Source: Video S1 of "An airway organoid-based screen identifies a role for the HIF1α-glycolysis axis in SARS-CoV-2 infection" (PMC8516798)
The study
The authors differentiate human pluripotent stem cells (lines H1 and RUES2; which one is filmed is not stated) stepwise into airway organoids, with a final air-liquid interface culture meant to promote ciliated cells. They characterise the cell types, then use the organoids for SARS-CoV-2 infection and a chemical screen.

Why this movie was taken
It is part of the basic description of the organoids, alongside single-cell RNA sequencing, immunostaining and a phase contrast still. No virus or drug treatment is mentioned for it. It is a single grey-scale panel, apparently label-free transmitted light (probably phase contrast), described as high-speed microscopy. There are no fluorescent markers, so brightness reflects optical contrast only. The file has 100 frames, 696 by 520 pixels; frame interval, duration and scale are not given, and the two frames seen have no clock, scale bar or labels. Individual cells and structures are not identified in them.

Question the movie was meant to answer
What surface structures do the living cells in these cultures have, and what movement, if any, is seen at or near the cell surfaces?

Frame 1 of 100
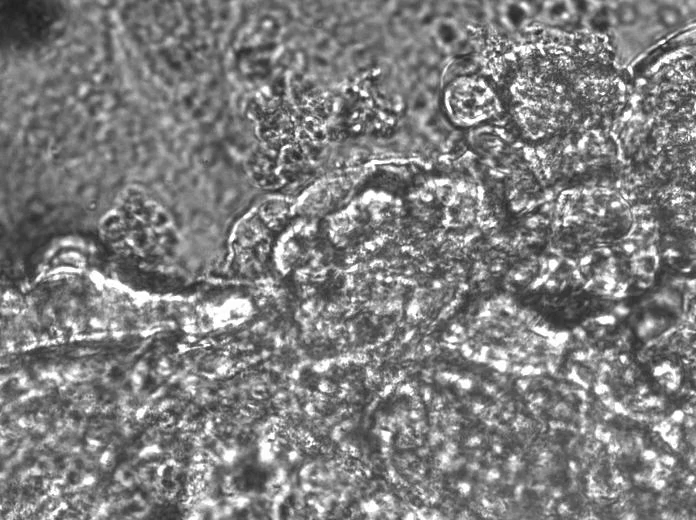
The tissue is a human airway epithelium grown from pluripotent stem cells, with its free edge facing fluid. In native airway, basal cells renew the layer, secretory cells supply mucus and protective proteins, and multiciliated cells each carry a couple of hundred motile cilia on their apical surface. Dynein motors slide the microtubule doublets of each axoneme using ATP, and the bending that results, typically about 5 to 20 beats per second in mature human cells, drives mucus along. Air-liquid culture promotes this ciliated fate, so high-speed imaging asks whether cells here have built working cilia, something a marker stain alone cannot show.

At this moment the epithelium is a thick, granular mass whose border bulges into smooth, domed cells or cell groups, while a rounded, clear-rimmed body, perhaps a bleb or a loosening cell, sits beside a larger granular cluster. That cluster has a ragged, bristly outer margin that could be a ciliary tuft seen edge-on, but clinging mucus or debris would look similar. The granular clumps just off the border are probably shed cells or secretions. No individual cilium can be identified with confidence, and one still cannot reveal beating; rapid, repeated motion confined to a cell's surface would be the telling sign.

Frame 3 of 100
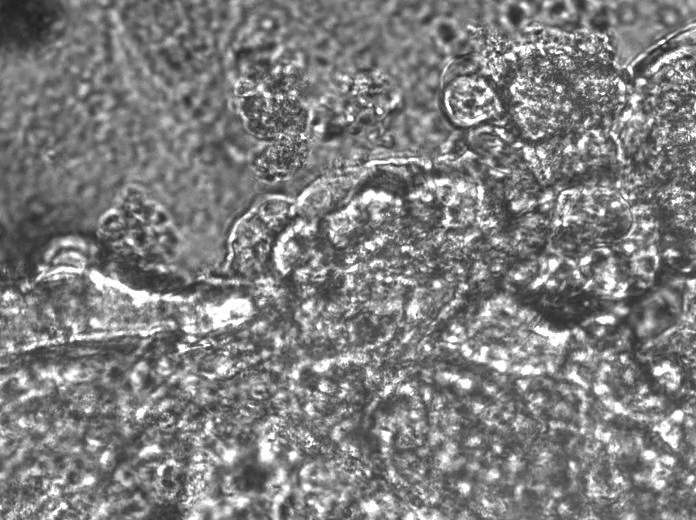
Fluid next to the domed cells is probably being stirred, because the loose clump just above them turns over and changes outline while the epithelium under it holds still. Over two frame steps the ragged clump becomes a compact two-lobed body and pulls apart from its granular neighbour, which also rearranges; most of this happens in the first step. The clump resting further along the border barely moves, so the motion is local rather than a drift of the whole bath, although that clump may simply be stuck down.

Beating cilia are the likeliest engine: the dome facing the moving clump carries a faint, fine fringe, the sort of border a ciliated apical surface would show. Alternatively, the clump could be shed cells turned by cilia of their own, or could be carried by a small local current. The bristly cluster noted earlier hardly changes, which weakens its reading as an active ciliary tuft. No individual stroke is resolved yet.

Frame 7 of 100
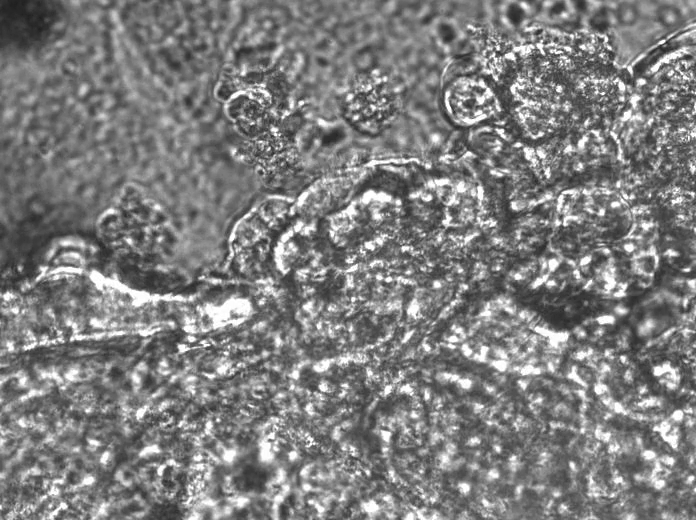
Fluid over the dome keeps moving the loose material, and the motion is now better described as turning in place with slow travel. The two-lobed clump shifts a little each frame along the border, away from the dome's crest. As it turns, a smooth-edged, probably cell-like body comes into view on its upper side while its lower lobe becomes diffuse and granular. Its neighbour shows a new face too, rounding into a compact granular ball without leaving its place. The steady progression fits sustained drive better than a single jolt.

Cilia on the dome remain the likeliest source: a fine, hair-like fringe persists on the surface beneath the clump, and its texture varies between frames while the cell outline stays fixed. Nearby beating could create a small eddy, and strands of mucus, which would not necessarily be visible, could keep the clumps from being swept off. Cilia on the clumps themselves would also explain the turning. Neither a beat cycle nor its frequency can be read here.

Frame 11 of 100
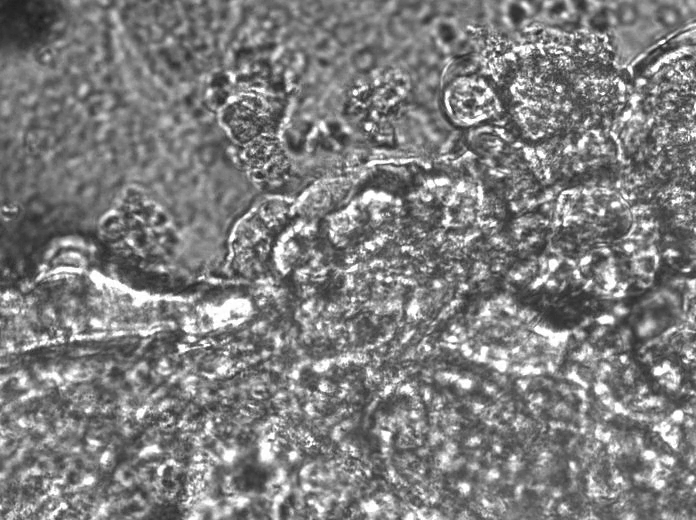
Fluid above the dome is still driving the loose material, but the clumps now turn and change shape more than they travel. The two-lobed clump stays almost where it was, so its earlier slow travel has nearly stalled; its upper, cell-like body presents a different face, and its diffuse lower lobe comes back as a compact, sharply edged one. Its granular neighbour opens from a ball into an elongated body, with a smaller lobe appearing from frame to frame on the side facing the dome. Either that lobe was hidden and has rotated into view, or flow is stretching a soft, perhaps mucus-bound aggregate. A small body between them unfolds from one dark mass into several lobes.

The clump further along the border, read earlier as nearly still, now shows rounded, cell-like subunits without leaving its place, so it may be rocking too, though a small focus change could do the same. The dome's hair-like fringe still shimmers over a fixed cell outline, as beating cilia would, but single strokes remain unresolved.

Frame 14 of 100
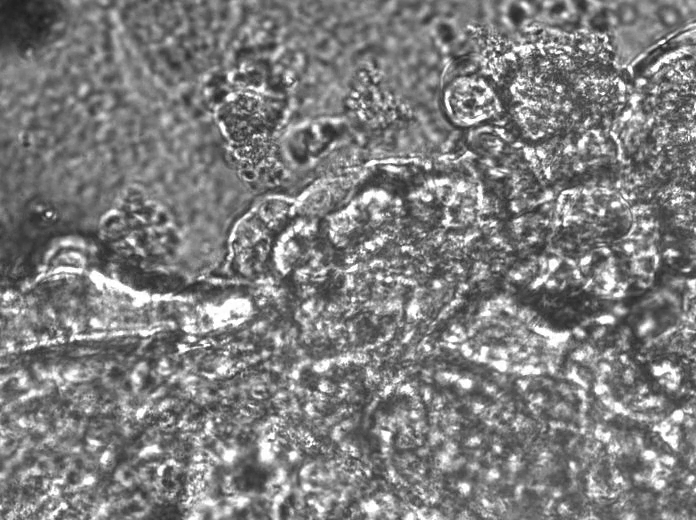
Fluid is moving beyond the dome as well. A small free particle near the far end of the border advances toward the dome in every frame, covering more ground at each step, while the resting clump beside its path rocks by only a percent or two of its width. That makes the particle the best flow tracer so far. It runs opposite to the two-lobed clump's earlier drift, so the fluid may be recirculating, as local patches of beating cilia could make it do, though one particle cannot map a flow.

Above the dome, the small body between the clumps gathers its lobes into one clear-rimmed, elongated body, probably a shed cell or cell pair, and tilts. Its granular neighbour loses the lobe facing the dome and becomes ragged and angular, while the two-lobed clump's lower end loosens into small rounded parts. Rotation or gentle shear of mucus-bound material would explain both. The dome's fine fringe persists, with strokes still unresolved.

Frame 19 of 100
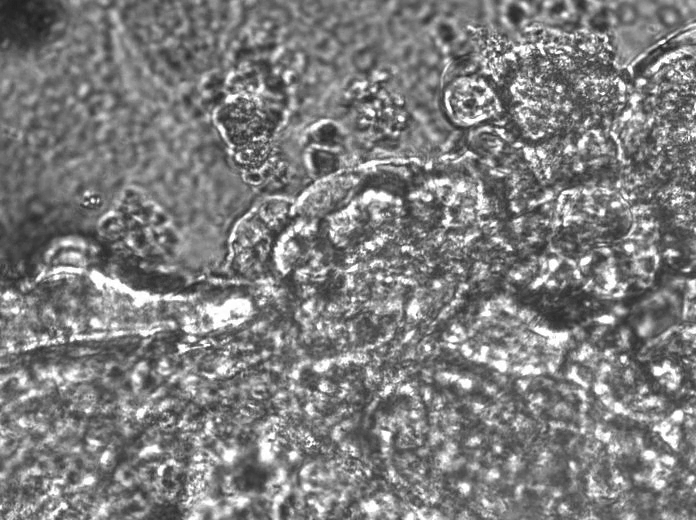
Fluid near the dome is now turning what is probably a pair of shed cells. The body between the clumps swings from lying nearly along the surface to standing upright, most of the turn coming before frame 18 and then slowing. A sharp boundary now separates two rounded, cell-like lobes, so a pair fits better than a single elongated cell. Its lower lobe swings toward the dome and its crest while the upper one hardly moves, as it would if fluid moves crestward faster near the surface than farther out.

The free particle keeps advancing toward the dome. In the same frames a second, fainter particle, in the pocket between the resting clump and the dome, rises away from the epithelium at every step. Inflow along the border and outflow beside the dome at the same time support recirculation, probably driven by surface cilia, though cilia on the pair itself could also turn it.

The granular neighbour rounds up again, and the two-lobed clump's lower end reshuffles with little travel, suggesting that both are tethered. The dome's fringe persists over a still cell outline, without resolvable strokes.

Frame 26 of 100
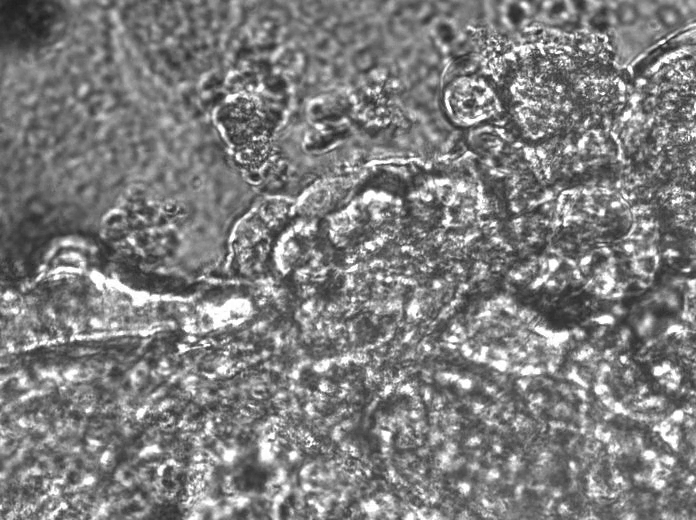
Fluid over the dome keeps tumbling the probable shed-cell pair, and the slowing seen by frame 19 was only a pause. The lower lobe first continues toward the dome's crest; by frame 23 only one dark body stands out, then two lobes separate again with the lower one on the side away from the crest. The pair has probably turned partly out of the plane, so in-plane shear alone is too simple. It also shifts toward its granular neighbour and now touches or overlaps it, perhaps sharing mucus.

Two tracers strengthen the case for recirculation. The faint particle that was rising beside the dome bends over after about frame 21 and travels outward and back along the border, away from the dome. The earlier free particle reaches the resting clump's far side by frame 21, and what is probably the same particle shows faintly against the clump's base at frame 23, emerges on its dome-facing side by frame 25 and lifts outward. It has been carried past the clump into the rising flow.

The two-lobed clump barely changes. The dome's cilia-like fringe persists, still without readable strokes, so ciliary drive remains an inference.

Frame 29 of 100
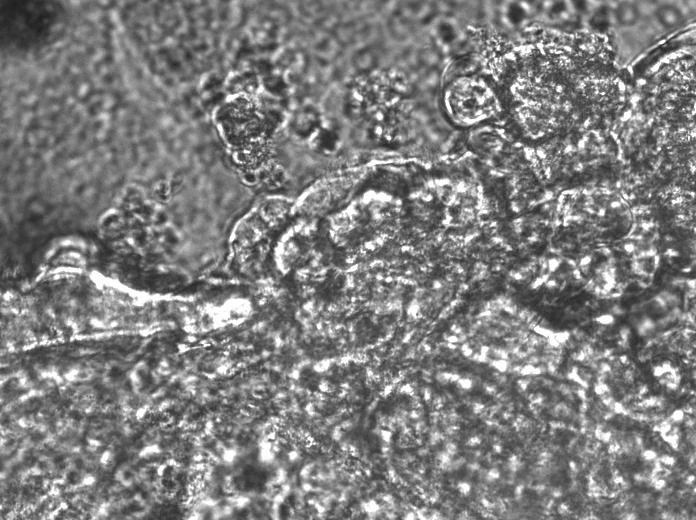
Fluid over the dome is turning the probable shed-cell pair crestward again. Its lower lobe passes beneath the upper one by frame 27 and reaches the crest side by frame 29, while the upper lobe fades and then looks smaller, so some of the turn is still out of plane. Elongated bodies in steady shear are known to tumble unevenly, alternating pauses and flips, so this repeat makes sustained near-surface flow more plausible; cilia on the pair could also do it. A gap now separates the pair from its granular neighbour, so their contact was overlap or a weak link at most. The neighbour meanwhile stretches toward the dome.

The small body beside the resting clump keeps lifting outward and now backs away from the dome. If it is the earlier incoming particle, it has reversed course, as a recirculating eddy would make it do. The second tracer moves the same way until it is lost at frame 29. Fine hairs still fringe the dome, without readable strokes.

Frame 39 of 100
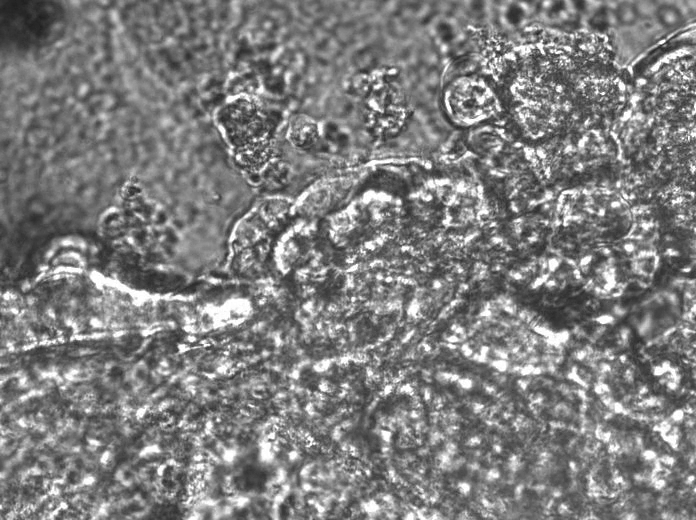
Fluid beside the dome now looks more convincingly like a recirculating eddy. A new fine particle appears by the dome's flank, on the side facing the resting clump, at frame 31 and rises away from the epithelium in every frame. Meanwhile the small body beside that clump passes steadily over its outer tip, away from the dome. With the earlier inbound tracer, these suggest flow in along the border, up beside the dome and back farther out. Local ciliary pumping could drive that loop. Its legs are still mostly pieced together from different particles, but the inbound and rising legs have already been seen together, and here the rising and returning ones are.

The probable shed-cell pair first turns in the same sense as before, its crest-side lobe rising. The lobes overlap at frame 34 and then reappear side by side, one a sharply rimmed, granular cell and the other dark and blurred, consistent with tilt through depth; turning then slows. The granular neighbour keeps turning without leaving, while the two-lobed clump hardly moves. The dome's fine fringe persists, without readable strokes.

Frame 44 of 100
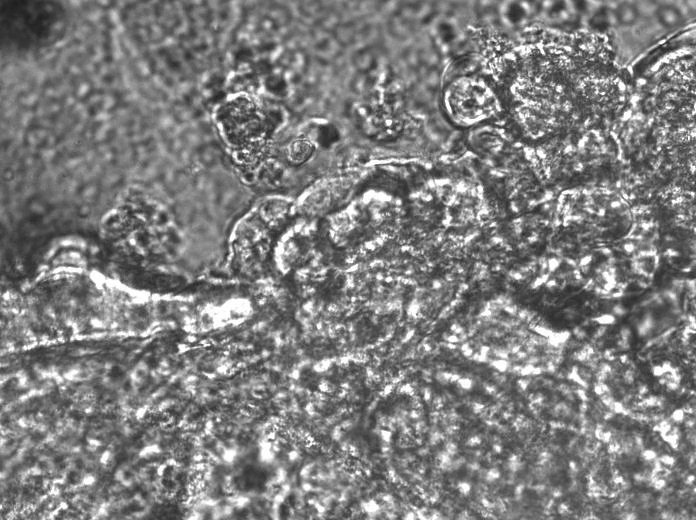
The recirculating eddy now shows its descending leg. The small body that had passed over the resting clump's outer tip turns down toward the tissue after frame 40 and can be seen sinking against the clump itself by frames 43 and 44. Meanwhile the fine particle that rose beside the dome keeps moving outward in every frame and also back along the border, away from the dome, with no pause or reversal. Steady pumping by surface cilia would explain both paths, though the bath could have another source of flow.

The probable shed-cell pair turns in the same sense as before, and as the loop. Its sharply rimmed granular cell sinks toward the epithelium, while the dark crest-side lobe rises and becomes more compact, probably as it tilts through depth. Most of this happens by frame 42, then it slows. The granular neighbour narrows at its outer end and broadens near the dome without leaving, whereas the two-lobed clump stays held. Hairs still fringe the dome, but their strokes are unresolved, so ciliary drive is still inferred.

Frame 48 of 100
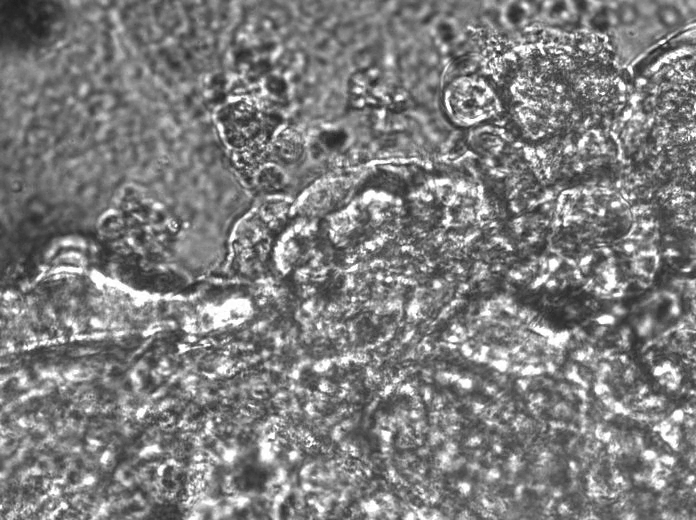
Fluid beside the dome has now carried one small body right round the resting clump, which makes the eddy a closed loop rather than an inference from separate legs. The body sinks to the clump's base by frame 45, crosses to its dome-facing side by 46 to 47, and at frame 48 is rising where it rose at frame 25, about 23 frames earlier. The fine particle keeps travelling away from the dome on the outer leg. Local pumping by surface cilia remains the likeliest drive.

The probable shed-cell pair separates, so my reading of its lobes as a joined pair was probably too firm. The granular cell moves away from the crest at every step, losing its crisp rim as it probably tilts or leaves focus, and ends against or over the two-lobed clump. The dark body stays nearer the crest, and a smaller lobe emerges beneath it by frame 48. They may have been separate cells, or joined by a mucus strand that stretches.

The granular neighbour turns more dramatically: its broad end, previously near the dome, now faces outward above a narrow stem. Hairs still fringe the dome's fixed surface, without readable strokes.

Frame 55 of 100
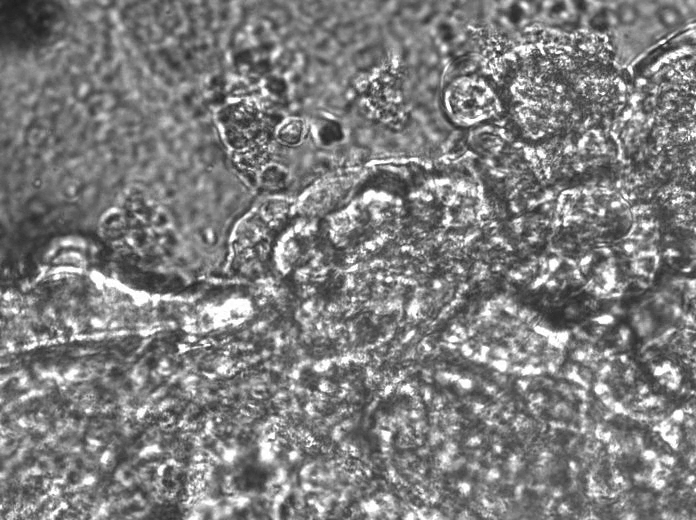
Fluid in the pocket between the resting clump and the dome keeps the circling body moving, now on a new path. The body hangs on the clump's dome-facing side until about frame 51, slips back toward the tissue by frame 53, then turns oval and crosses toward the dome's flank. It is probably the same body that has just rounded the clump, so the eddy is moving it from a path close around the clump to one nearer the dome.

The two shed cells stop separating, so calling the pair pulled apart was premature. The granular one regains a crisp rim, probably by tilting or returning to focus, and stays against the two-lobed clump, perhaps caught in mucus. The dark body tumbles in place: a second lobe shows through frame 53, and a round, rimmed cell is left by frame 54, the other lobe probably hidden behind it.

The granular neighbour loses its narrow stem and regathers into a ragged mass with fine bristles at its outer tip. These could be cilia, which would let it turn itself, or mucus strands. The dome's fringe persists, with strokes still unresolved.

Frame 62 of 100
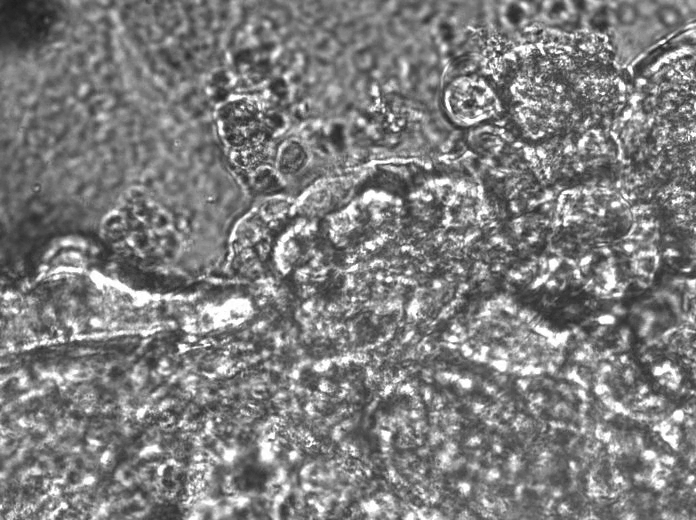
Fluid beside the dome now turns a single body back on itself, in the same sense as the wider eddy. The oval body rises along the dome's flank until about frame 57, arcs back away from the dome, and by frame 62 is descending along the resting clump's dome-facing side, most of the way round a small loop in open fluid. A bright speck that appears beside it at frame 56 is left behind and keeps rising outward. The body's tight turn and the speck's separate course fit an eddy centred in the pocket between clump and dome. A mucus strand pulling the body home would explain only the first.

The granular shed cell sinks toward the epithelium after frame 57, changing from a small, bright-rimmed profile to a larger oval, probably as it turns its broad face to view. The dark body shrinks and blurs, as if tilting or leaving focus, and small bodies appear between the two.

The granular neighbour loosens, and its bristly tip gives way to bright granules, which weakens the idea that it carries cilia. Fine hairs remain on the dome's still surface, the likeliest drive, but their strokes are still unresolved.

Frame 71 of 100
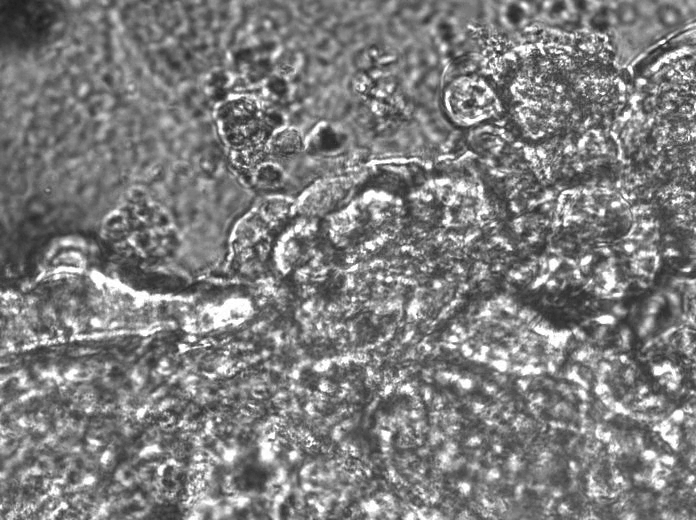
Fluid beside the dome completes one small loop and starts a wider one with the same body. Leaving the resting clump's dome-facing side at frame 63, it passes the position it held at frame 54, having closed the small circuit in about 10 frames. It then sweeps along the pocket floor to the dome's foot by frame 66, climbs the dome's flank through frame 69, and by frame 71 is heading back outward past the two-lobed clump. A full turn that fits recirculating fluid leaves little room for a strand simply tugging it back and forth. The speck ahead of it also continues outward and back.

Over the dome, the granular shed cell has stopped sinking and from about frame 67 moves slowly outward along the two-lobed clump. The dark body tumbles from an elongated form to a compact, bright-rimmed one by frame 67, then shifts toward the granular cell until the two nearly touch by frame 71. A mucus strand could link them, though a tilting cell edge would look similar.

The granular neighbour again shows a broad outer cap on a narrow stem around frames 66 to 68, as at frame 48, then draws out upright. Fine hairs persist on the dome's fixed surface, although no stroke can be followed.

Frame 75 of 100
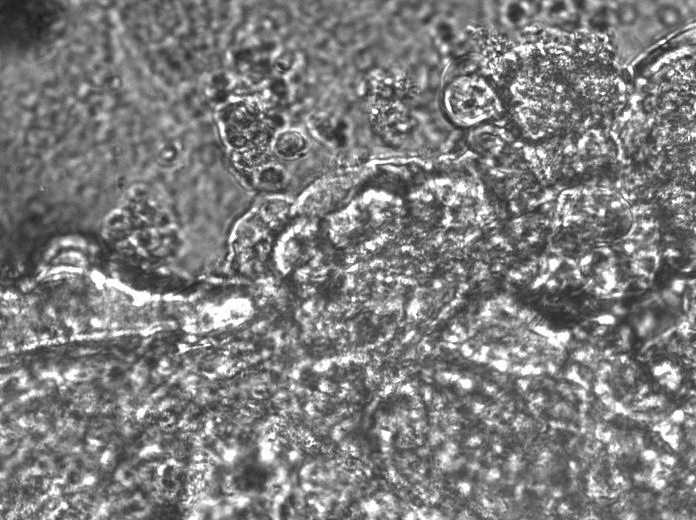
Fluid over the dome is still turning the two shed cells, and last interval's gathering was brief. By frame 72 a clear gap opens as the dark body shifts crestward, so their near-contact was probably a passing alignment, and the mucus link I suggested loses support. The granular cell stays near the two-lobed clump but regains a crisp rim by frame 73, then looks rounder, probably as it tilts or returns to focus. The dark body loses its sharp rim from frame 74 and shows a granular part beside dark lobes, consistent with turning through depth.

The rounded body that has just climbed the dome's flank leaves the two-lobed clump behind and travels away from the dome and slightly outward, then levels off, so one particle now runs from the eddy's rising leg straight into its return leg. The granular neighbour collapses from its upright form into a broader, two-part mass, so it remains loosely bound rather than being drawn out. Fine hairs still fringe the dome's fixed surface. Ciliary drive remains likely, but beating cannot be followed stroke by stroke.

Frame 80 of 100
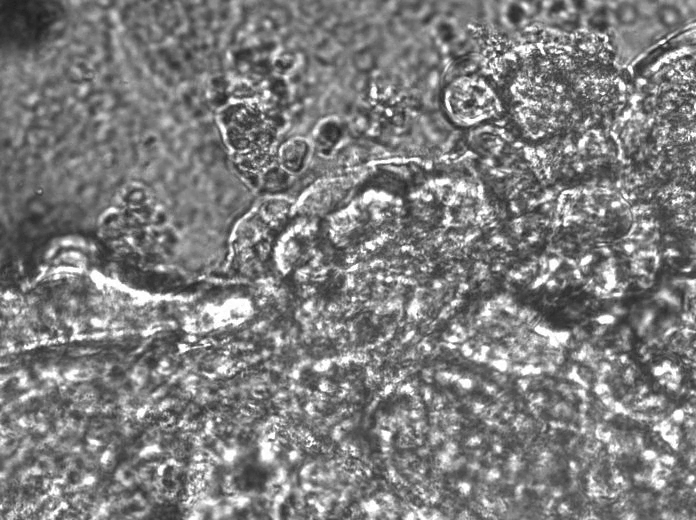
Fluid over the dome completes another partial turn of the dark shed body, in the same sense as before and as the eddy. Its crestward end rises, so its long axis goes from tilted one way, through parallel to the surface at frame 77, to tilted the other way by frame 79; it then appears compact and rimmed, probably end-on. It looked much the same at frames 54 and 67, so it seems to turn about once every 13 frames. The granular cell blurs at frame 77, then becomes an upright, angular, crisply rimmed cell that has sunk slightly toward the epithelium. The two come close again around frames 77 to 79 without staying together, so passing alignment still fits best.

The small rounded body on the outward path curves back toward the epithelium and sinks onto the resting clump's outer tip, gaining speed over the last steps. It follows the descending leg taken by the earlier circling body, on a wider arc, as a sustained eddy would carry it.

The granular neighbour's lower part fades, leaving a ragged outer cluster. The dome's outline stays fixed beneath its fine fringe; ciliary strokes remain unresolved.

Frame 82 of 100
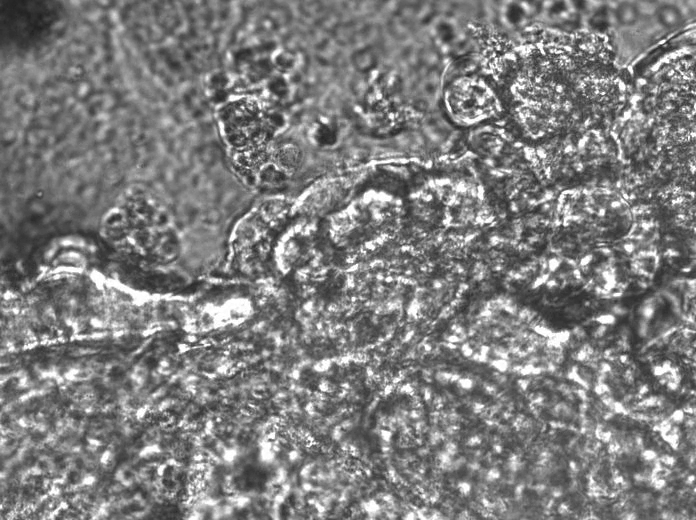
Fluid over the dome is still tilting the shed cells rather than carrying them off. The granular cell loses its crisp rim step by step, going from angular to a faint, rounder profile while shifting only slightly toward the two-lobed clump, so it is probably rolling or leaving focus. The dark body turns almost in place: its small epithelium-side lobe merges into one compact, rimmed mass by frame 81, then a bright point shows at its outer end.

The granular neighbour spreads back toward the dome, so the lower part that faded earlier had probably tilted out of view rather than been lost. The body that sank onto the resting clump's tip is lost against it at frame 81. At frame 82 a ring-like profile of about its size stands at the clump's base on the dome-facing side, probably the same body carried across by faster flow near the tissue.

An oval profile beside the dark cleft within the tissue also changes contrast, perhaps loose material moving in an enclosed space. The dome's outline stays fixed, and ciliary strokes remain unresolved.

